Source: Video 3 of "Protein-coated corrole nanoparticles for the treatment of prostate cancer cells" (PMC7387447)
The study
The authors make nanoparticles of a gallium corrole, (2)Ga, coated with human serum albumin (HSA), add them to cultured human prostate cancer cells (DU-145), and test how the corrole enters the cells and what it does to them.

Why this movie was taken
It is the control in a set of calcium recordings; the companion movies use 2 or 20 µM nanoparticles. Live DU-145 cells were loaded for 30 min with Fluo-8 AM (4 µM), a fluorescent indicator that gets brighter when calcium inside the cell rises, washed three times, and then given HSA without corrole. Single panel, shown in grey: Fluo-8 fluorescence through a FITC filter, ×20 objective, GE IN Cell Analyzer 2000 (fluorescence microscope). The clock at upper left runs from 00:00 to 10:00, read as min:s because the legend states 10 min; with 21 frames this is about 30 s apart. HSA was added at about the start of imaging. No scale bar. The paper does not say what the small bright spots and rings are.

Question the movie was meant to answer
Does the calcium signal in the cells change during the 10 min after HSA alone is added, and if so, when and in which cells?

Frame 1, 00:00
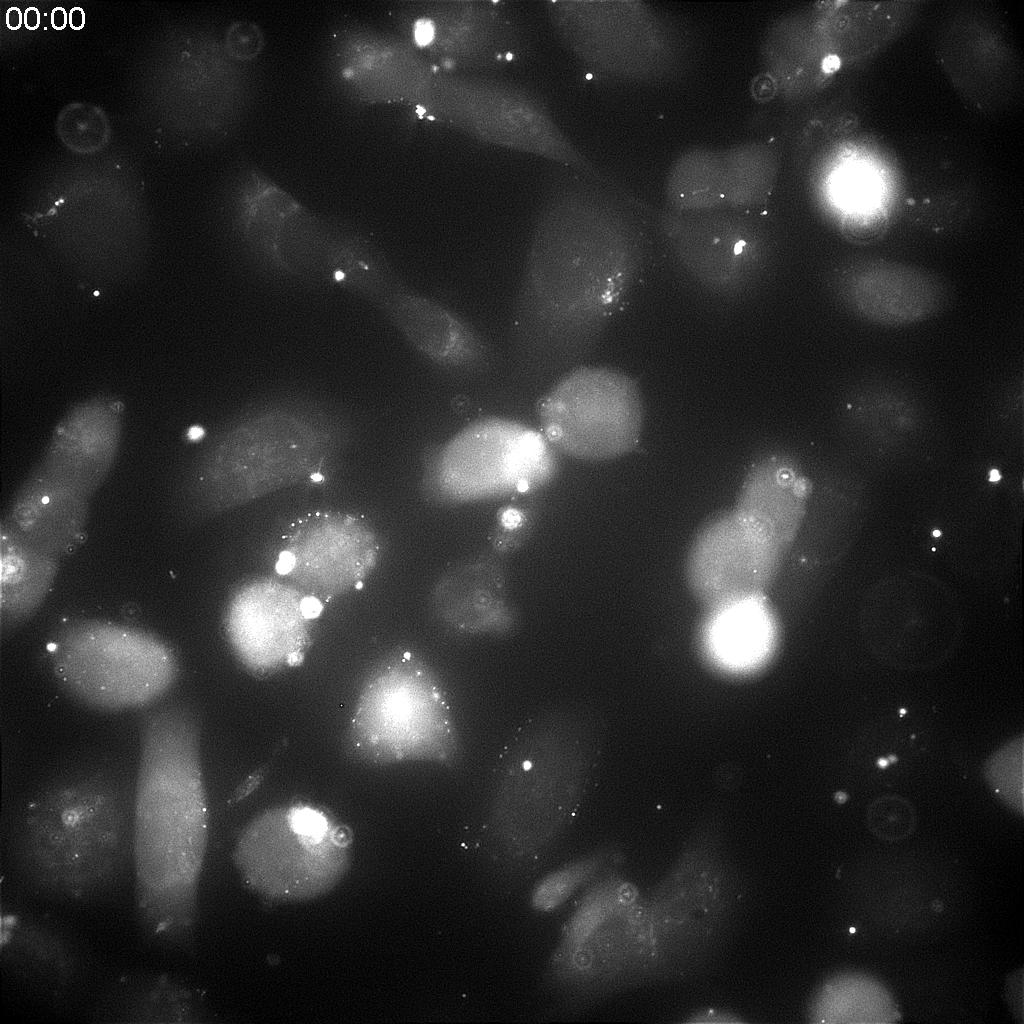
These DU-145 prostate cancer cells normally hold cytosolic calcium near 100 nM, with pumps pushing it out across the plasma membrane and into the endoplasmic reticulum; opening channels in either membrane raises it within seconds. Esterases inside the cells cleave Fluo-8 AM and trap the indicator, so a rise should appear as brightening of a cell body. HSA alone tests whether the carrier protein, or the act of adding it, disturbs this balance without corrole. It need not be inert: in other cells, albumin-bound lipids such as lysophosphatidic acid can trigger calcium release, and fluid addition can provoke ATP signalling.

At the start the population is very uneven. Most spread or elongated cells are dim and fairly uniform, consistent with low resting calcium, while several compact cells are brighter and two round ones are saturated. The saturated cells may be calcium-overloaded, dying or detaching, but Fluo-8 is not ratiometric, so thickness and dye load could also explain them, and further rises there would be hidden. Puncta lining some cell margins are probably dye in vesicles or stuck to the surface; the large bright bodies against some cells could be blebs or debris. One frame cannot show a response, so each cell must serve as its own baseline.

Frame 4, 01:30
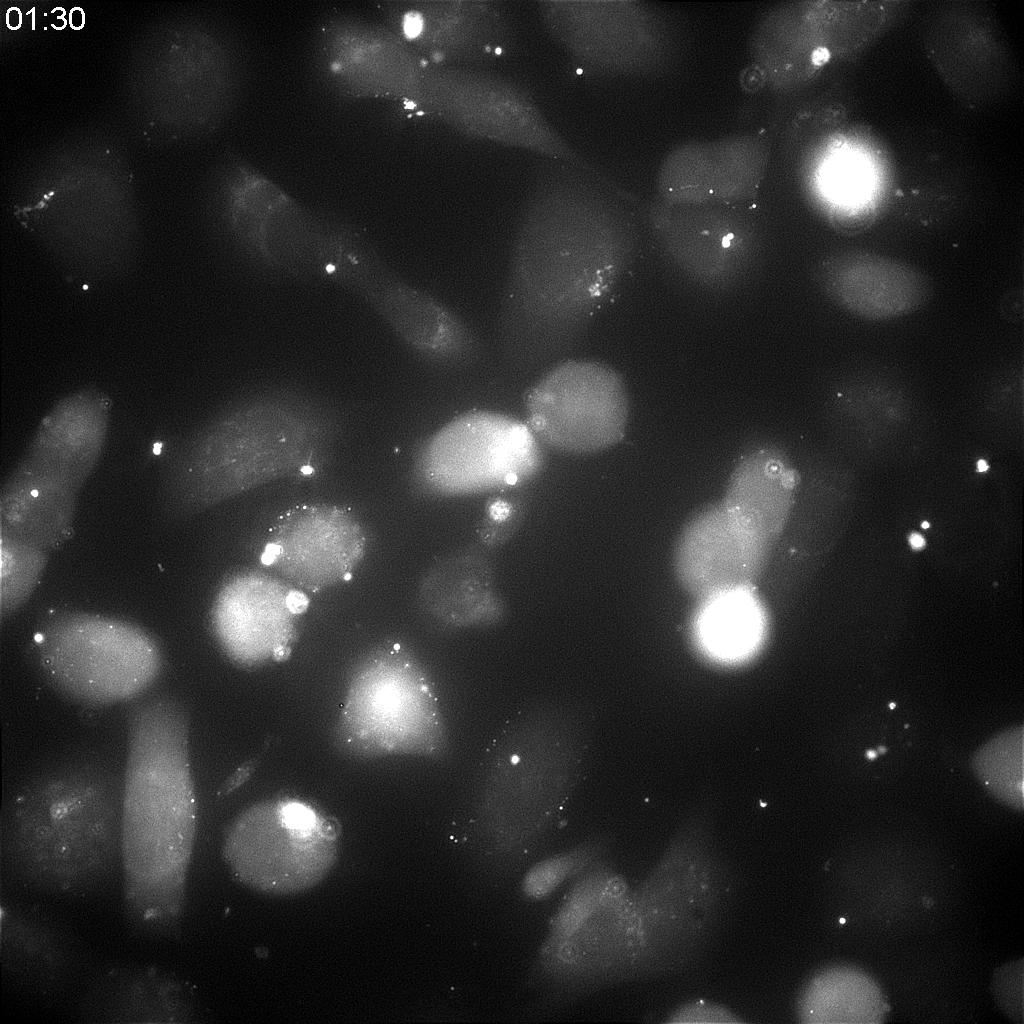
The DU-145 cells hold their calcium steady through the first 90 s with HSA. Dim spread cells stay dim, moderately bright ones keep their rank, and no cell body shows a clear, sustained brightening. Receptor-driven release, such as that triggered by ATP or lysophosphatidic acid, usually begins within seconds and often lasts tens of seconds, so a strong, shared response to the protein or its addition looks unlikely. A spike falling between frames 30 s apart could still be missed, as could a rise in the saturated cells. The bright patch at one end of the compact cell in the central pair looks slightly weaker, but a small focus change could do this as easily as falling calcium.

The whole field shifts together, so the cells are not migrating. Marginal puncta and most large bodies beside cells keep their places, indicating attachment or internalisation, whereas several specks and rings between cells move independently or vanish, as loose material would.

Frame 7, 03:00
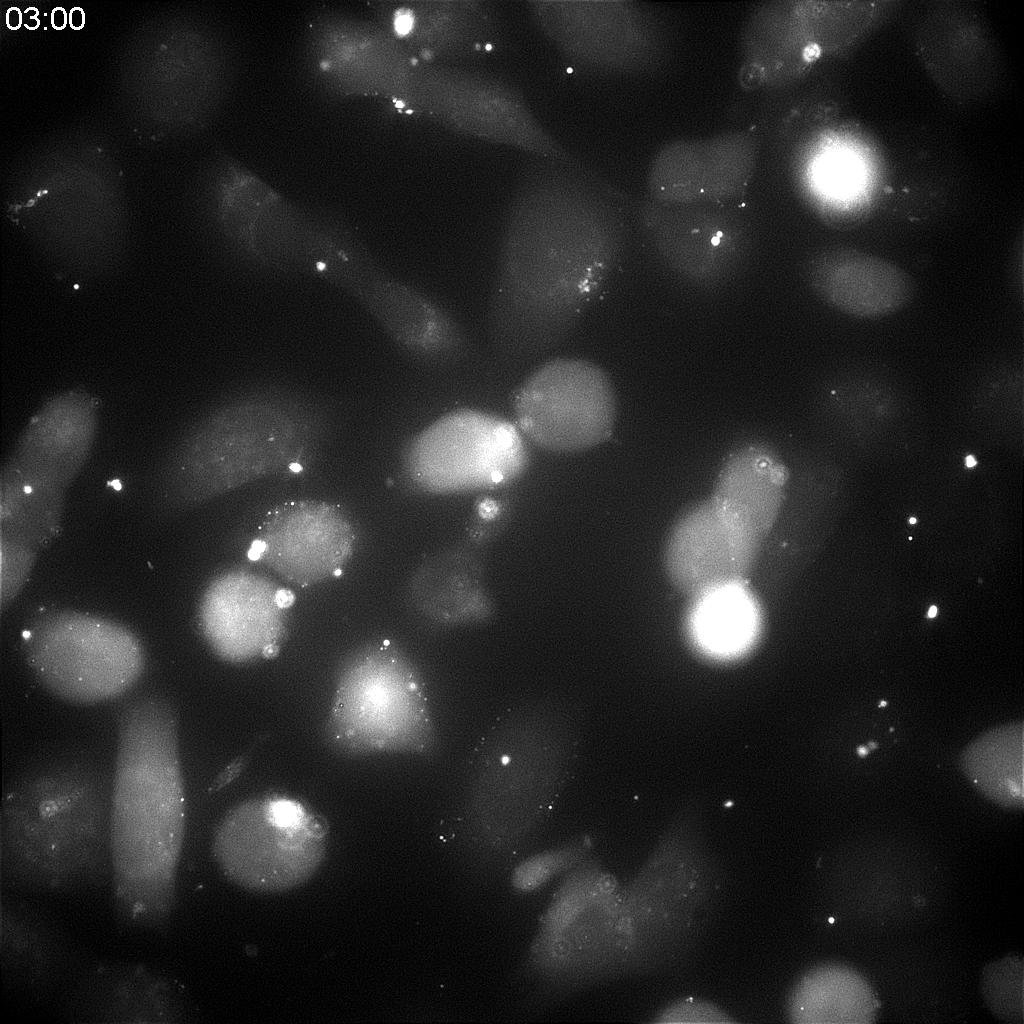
The DU-145 cells still show no calcium rise three minutes into HSA exposure. No cell brightens ahead of its neighbours and passes a signal on, so paracrine signalling such as an ATP wave looks less likely. A slowly building entry of calcium through store-operated channels should also be starting to show if HSA had emptied the stores, though a small one could still escape notice.

The trend is instead downward and widely shared: since 01:30 Fluo-8 falls by about 10% in a typical cell, dim spread cells included, and the clipped core of the upper saturated cell shrinks too. Dye export by anion transporters, bleaching, the lamp or slight defocus could do this across unrelated cells; a synchronous fall in resting calcium is possible but less likely. A few compact cells barely take part.

The dim cell above the central pair begins to lose its faint extension toward that pair, which may be an edge retracting. Bodies and puncta at cell margins stay with their cells, with no new blebs evident, while loose particles drift separately, including one that leaves its partner.

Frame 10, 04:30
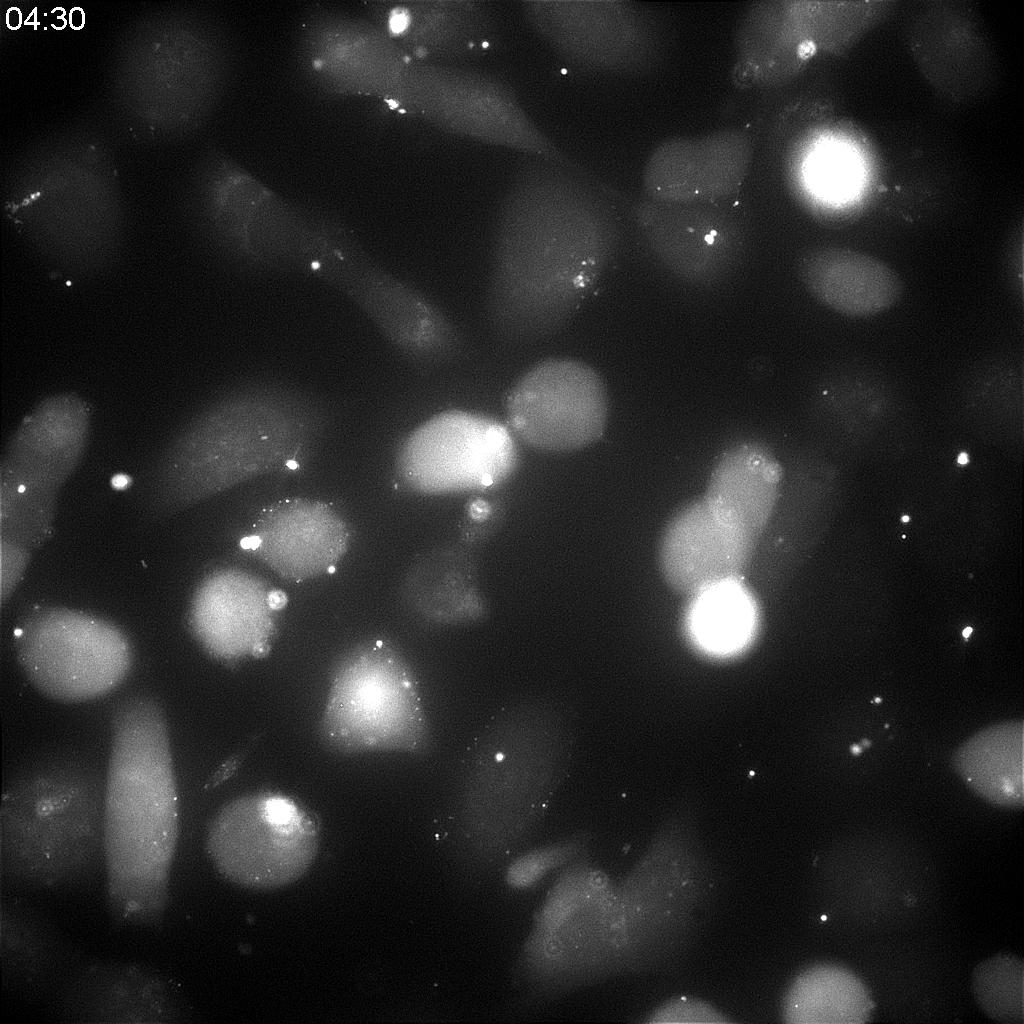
One DU-145 cell now brightens well ahead of the rest: in the overlapping pair at the field edge, beyond the upper saturated cell, one cell gains nearly 30% in Fluo-8 from 03:00 to 04:30 while its partner gains far less. It brightens through its visible body over several frames, which suits a slow calcium rise better than a passing particle, but it is cut by the field edge and may still be changing in thickness.

The other cells show only a weak common recovery of about 8%, so no large shared calcium response appears and nothing spreads from cell to cell. The compact cell of the central pair rises more, by about 17%; the core of the triangular cell only edges up. A partial recovery argues against bleaching or dye export as the only cause of the earlier fall. Small puncta hardly change in sharpness, so a focus shift alone explains it poorly, but lamp, focus and small calcium changes cannot be separated.

The dim cell above the central pair keeps drawing in its extension while its neighbours hold still, as a contracting or detaching cell edge would. The tethered-looking pair of bodies beside one compact cell swings around while staying at its margin, so it is probably attached outside the cell.

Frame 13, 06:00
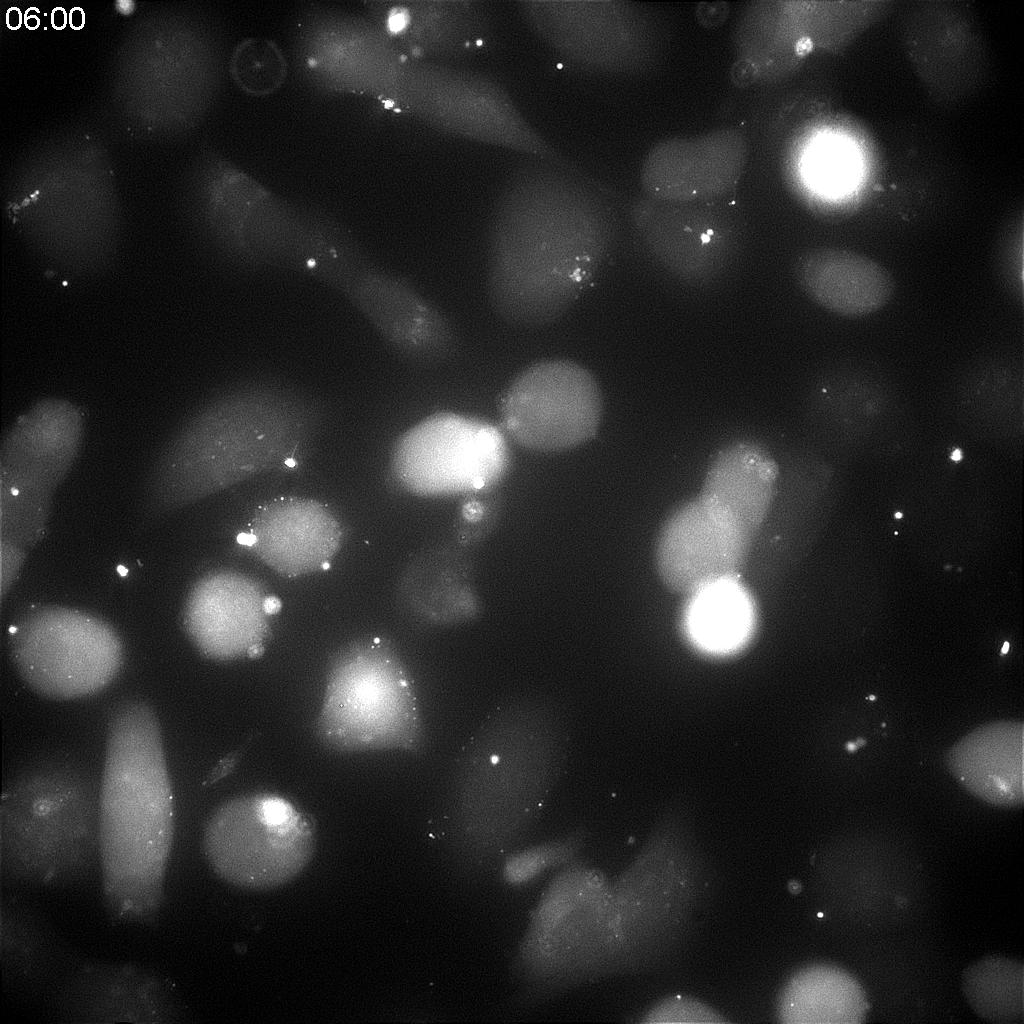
The edge-pair DU-145 cell reaches its brightest Fluo-8 at 05:30, roughly 45% above its 03:00 level, and has begun to fall by 06:00. A rise over minutes that turns over resembles calcium leaking or entering and then being pumped out again, though a change in thickness in this partly visible cell could imitate it. Its neighbours do not follow with a matching wave.

The compact cell of the central pair climbs to about 30% above 03:00, its body becoming more even with its end patch, which has faded. Most cells, dim ones included, are only about 10% above 03:00 and near their starting level, while the core of the triangular cell softens. The shared part could be optical; the excess in these two cells is harder to explain that way, although the body attached to a nearby round cell changes from a ring towards a filled spot, so some focus effect remains possible. No readable cell suddenly loses its dye, so their membranes probably remain intact.

The dim cell above the central pair has by now pulled in much of its extension and has a rounder edge. Its signal holds up relative to other cells, as gathering the same dye into a thicker body would do.

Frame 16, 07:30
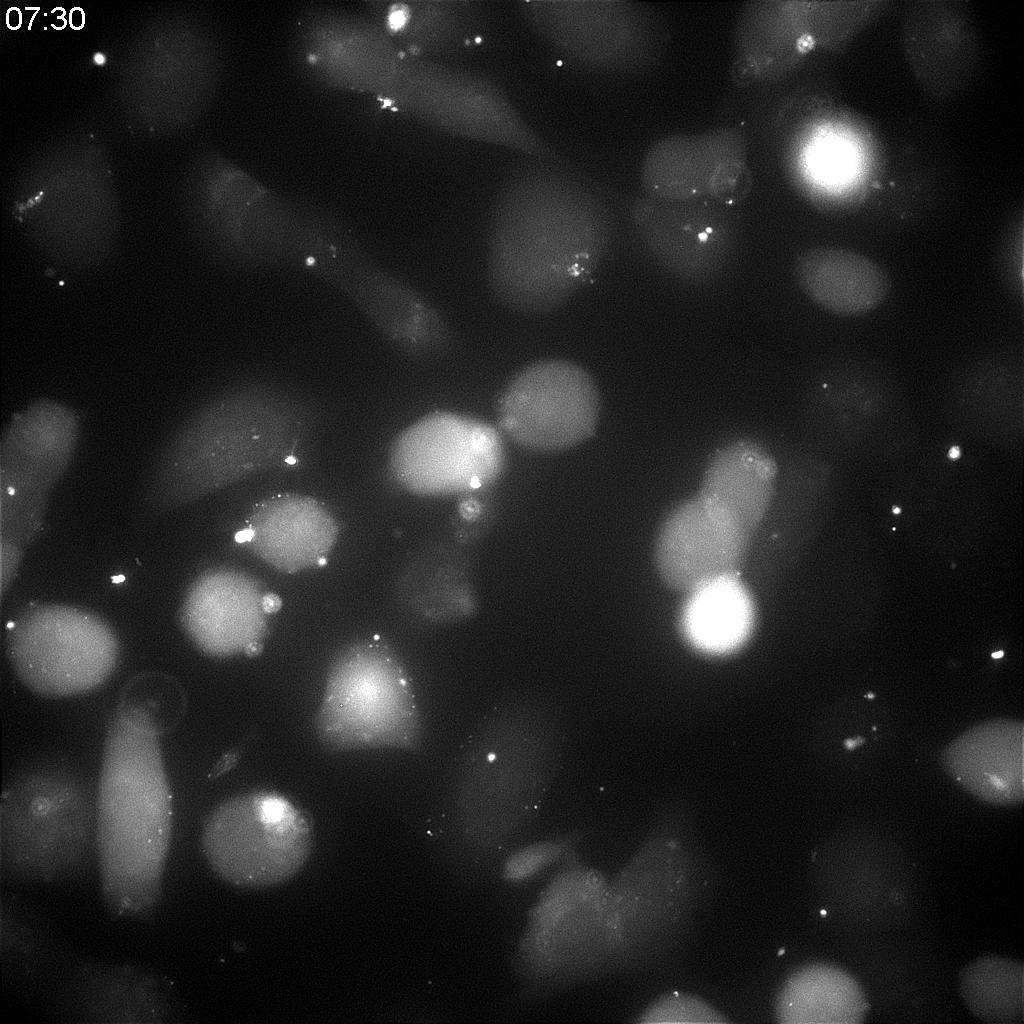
The DU-145 cells that had brightened now come back down. The edge-pair cell returns by 07:30 to its 03:00 level, completing a slow rise and fall of several minutes, and the compact cell of the central pair loses over a tenth of its Fluo-8, until the end patch stands out from the body again. Pumps restoring calcium after a small rise could produce both, and progressive overload in these cells now looks unlikely. Most other cells also fall by nearly 10%, and the body attached to the nearby round cell returns from a filled spot to a ring, so part of the decline is shared and probably optical or dye-related.

The two saturated round cells are fading as well: the clipped core of the upper one shrinks by about 40% between 06:00 and 07:30 and that of the lower one by about a quarter. This exceeds a slight change in the upper cell and may be falling calcium, dye loss or detachment out of focus.

The dim cell above the central pair continues to shorten. A large faint ring crosses several cells in turn and ends over the tip of the spindle-shaped cell, while another reaches the upper pair; their travel indicates out-of-focus particles suspended above the cells, not newly formed blebs.

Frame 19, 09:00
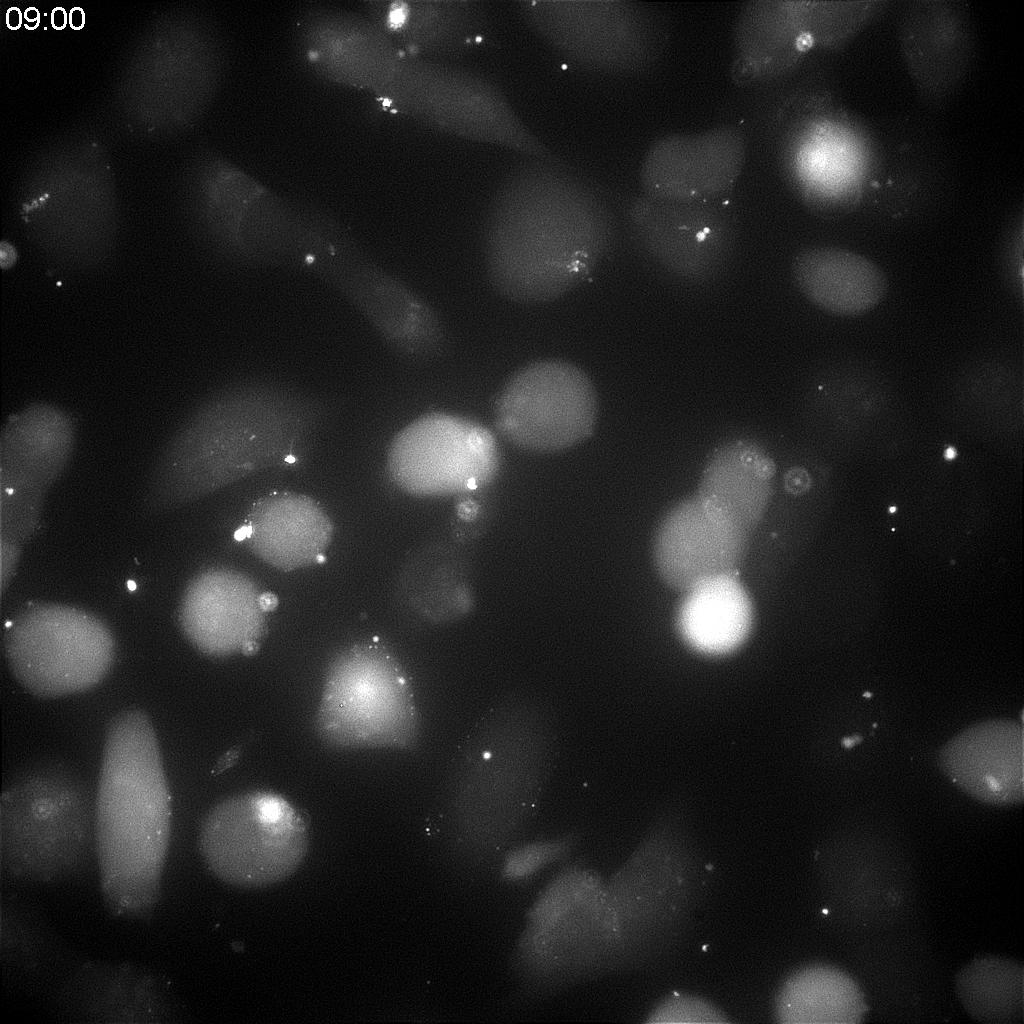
The upper of the two saturated round cells abruptly loses much of its Fluo-8 signal. It is still clipped at 08:00, falls below saturation in most of its core by 08:30, and dims only a little more by 09:00, remaining brighter than most cells. Its unclipped halo drops by roughly a quarter in that one step, while neighbouring cells drift down by only a few per cent, which rules out a lamp or whole-field focus change. The shrinking of its core since 06:00 was probably the beginning. The likeliest cause is partial dye escape through a failing plasma membrane in a cell already stressed or dying at the start; a fall from very high calcium, or the cell shifting out of focus, could also do it.

The lower saturated cell stays clipped at its centre, but its clipped area halves between 07:30 and 09:00, so it too is losing signal, more gradually. No other cell shows a calcium rise, and two early-bright cells are weak evidence for an effect of HSA.

The dim cell above the central pair is now nearly round. A ring approaching the stacked cells shrinks and sharpens as it moves, as a suspended particle coming into focus would.

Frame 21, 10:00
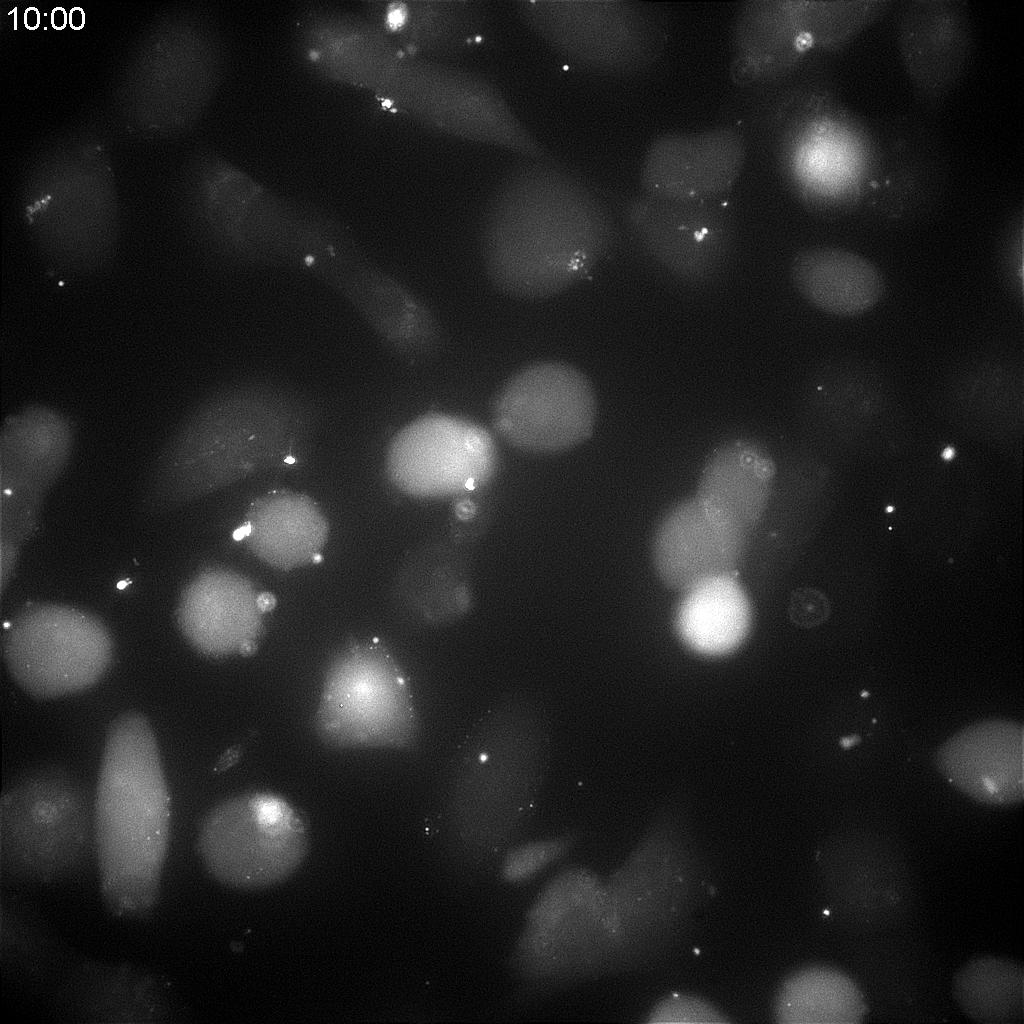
The DU-145 cells finish ten minutes with HSA without a shared calcium rise: in this last minute dim spread cells stay dim, the compact cell of the central pair and the triangular cell hold roughly level, and no readable cell empties of dye. Calcium leak and pumping therefore seem balanced in most cells, so a broad rise with corrole could not easily be blamed on the carrier. Spikes shorter than 30 s remain untested.

The upper round cell keeps most of its reduced Fluo-8 signal, slipping by under a tenth. A wide-open membrane should lose dye faster, so this weakens my earlier preference for a failing membrane; a brief leak that resealed, a fall in calcium or a shift in cell position fit as well. The lower saturated cell now drops below saturation over most of its core, having lost about two thirds of its remaining clipped area since 09:00. Both of the brightest cells thus dim late, which is the opposite of calcium overload building up.

The dim cell above the central pair ends round, with no extension and no burst of Fluo-8 along the way. The ring beside the stacked cells travels on, sharpens, then widens and fades, so it crossed or left focus as a suspended particle would; whether it was sinking is unproven.

